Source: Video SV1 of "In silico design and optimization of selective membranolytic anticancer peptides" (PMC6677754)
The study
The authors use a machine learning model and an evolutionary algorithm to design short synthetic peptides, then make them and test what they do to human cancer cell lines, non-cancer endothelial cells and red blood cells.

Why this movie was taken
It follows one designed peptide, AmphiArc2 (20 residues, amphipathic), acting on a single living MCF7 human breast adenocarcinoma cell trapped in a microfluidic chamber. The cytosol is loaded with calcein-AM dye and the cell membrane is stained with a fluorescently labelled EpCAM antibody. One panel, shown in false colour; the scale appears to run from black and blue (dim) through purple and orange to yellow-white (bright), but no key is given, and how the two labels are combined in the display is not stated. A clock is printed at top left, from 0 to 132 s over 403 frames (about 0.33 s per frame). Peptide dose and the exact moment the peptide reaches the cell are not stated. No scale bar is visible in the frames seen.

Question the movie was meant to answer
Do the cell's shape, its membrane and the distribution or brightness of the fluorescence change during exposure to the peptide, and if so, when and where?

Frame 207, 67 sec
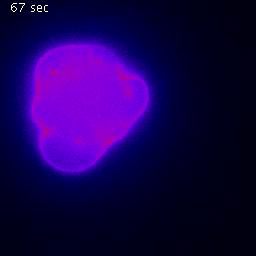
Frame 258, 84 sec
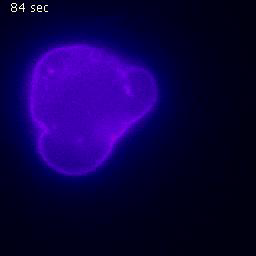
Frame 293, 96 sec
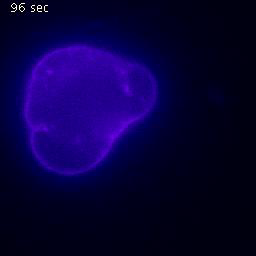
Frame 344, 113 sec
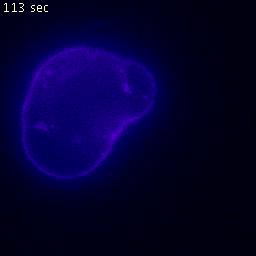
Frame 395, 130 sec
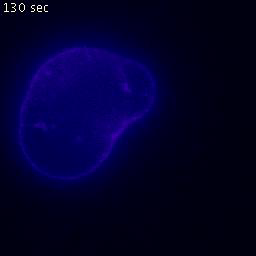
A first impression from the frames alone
Internal EpCAM-rich patches appear to trace a ghost of the cell's original outline. As membrane balloons outward, several label-rich patches stay nearly fixed. Together they lie close to, or slightly inside, the round perimeter the cell had before blebbing. The notes treat the right band and left spur separately; the upper-left puncta and the faint lower spot seem to fit the same ring. Inference: a remnant of the cortex, with folded or internalised membrane attached, survives as a cage while bilayer detaches over much of the surface. EpCAM spans the membrane, so bare cortex alone cannot explain the signal.

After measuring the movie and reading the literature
Swelling dying cell leaves bright edge patches behind
As one peptide-treated cancer cell swelled and ballooned, three bright bits of its edge stayed in place inside it, two of them notches between bulges that the surface was seen to peel away from, but they did not form a complete ghost of the old outline.

The patches do not trace a ghost of the whole outline; that part of the finding failed. What remains, in one cell and one movie, is that 3 of the 4 named features come from the cell's edge and stay behind as it swells.

The cell loses dye and pushes out large blebs after AmphiArc2. I turned the false colour back into intensity and compared the rim before blebbing (frame 108) with later frames. The upper-left punctum, right band and inner end of the left spur lie within about 5 px of the old rim, while the spur's outer end lies 4-7 px outside it. A first test seemed to show signal all along the old outline. When I masked the three patches and kept clear of the late rim, no peak at the old rim remained. Under the large lower bleb the ridge covers 0-11% of angles, against 65-86% at the right bleb. The faint low spot, and a neighbour, were inside the cell before any bleb.

For 2 of the 3 rim-derived patches the origin can be watched. At the upper left, a bright notch between two bulges is present at frames 144-150 and the outer membrane moves off it at about 151-156. On the left the same happens at about 290-310. At the right the rim splits into a fixed and a moving layer at about 132-145, without a visible notch being peeled. The remnants then hardly move while outlined area grows 47%. That comparison is weaker than it sounds: two of its four spots are internal, and one distance grew by about 4 px.

I read this as local pinning: notches or bleb-base folds are held, then buried as membrane peels past. Cortex as the anchor is untested, as no actin label or z-stack exists. Merging bulges that trap a cleft would look similar. The EpCAM identity is also untested: the movie's channel is not stated in the passages read, and the supplement's antibody wording includes 'Isotype Ctrl'. There is no untreated movie, so I cannot say the peptide causes it.

Fig 1c shows the patches without comment. The nearest paper opened, PMC13213987, reports patchy membrane signal at bleb bases beside residual cortex at the original boundary; actin scars are known in Dictyostelium (PMC6375592). Left as new is inheritance from the old edge by peeling, and persistence in a leaking cell. I rate it a new case of a known kind, of modest interest.

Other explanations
(1) Trapped cleft or bleb-base fold by geometry alone: neighbouring bulges merge or overlap in depth and bury the notch between them, with no cortical anchor. For: 2 of 3 patches begin as cusps between bulges and the right band joins a bleb shoulder. Against: the remnants stay fixed for about 30-80 s after the outer edge has moved off, which a free fold need not do. About 0.3, and partly inside the main explanation.
(2) Sub-bleb invaginations formed anew at bleb bases (PMC13213987). For: patchy membrane signal at bleb bases beside residual cortex. Against: here the patches come from the existing rim, and no retraction is seen. Possible for part of the right band; about 0.15.
(3) Internal organelles or endosomes in a stationary cell body. Likely for the low spot and its neighbour, present before blebs. They also supply 2 of the 4 spots in the rigidity test, so that test is weak evidence for a cortical array. Unlikely for the 3 rim-derived patches.
(4) Drift, display or compression artefact. Drift of a few px was tested; blocks sharpen the edges of spur and upper-left patch but do not create them (also visible in Fig 1c). Under 0.05.

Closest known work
PMC13213987 (opened, passages), nearest: membrane dye gives intermittent signal along the bleb base in several cell lines; EM shows invaginations continuous with the membrane; residual actin cortex can remain at the original boundary beside them. Same: patchy membrane signal at the old boundary. Different: formed de novo, transient, retracting blebs, caveolin/Piezo1, no lytic peptide in the passages read. Left as new: remnants inherited from the rim, two of them by peeling from a pinned cusp, lasting to the end of the movie in a leaking cell.
PMC6375592 (opened, passages): Dictyostelium actin scar at the original cortex position; actin rather than a membrane label, and it dissolves.
PMC13083957 (opened, passages): membrane detaches from cortex and the bleb interior is poor in actin; no remnants in passages read.
PMC12699424 and PMC9938277 (abstract openings only): old cortex degraded; toxin-induced blebbing and lysis. Armbrecht 2017 (the chip paper cited) was searched for, not found, unread.

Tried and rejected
Ring or ghost outline: looked positive in a check, rejected by the masked, 12 px margin test in a check. A ridge much dimmer than the visible patches could still be missed; the same test does find the right band. First rim trace caught the clock text, fixed by masking. First centroid tracker jumped to the moving rim, replaced by peak tracking. Spur onset at frame 85 picks up the older lower-left spot and was not used. 'Remnants are where the rim was brightest' holds for 1 of 3 only and was dropped as a general claim. Whole-frame registration had no fixed landmark; two older puncta were used.

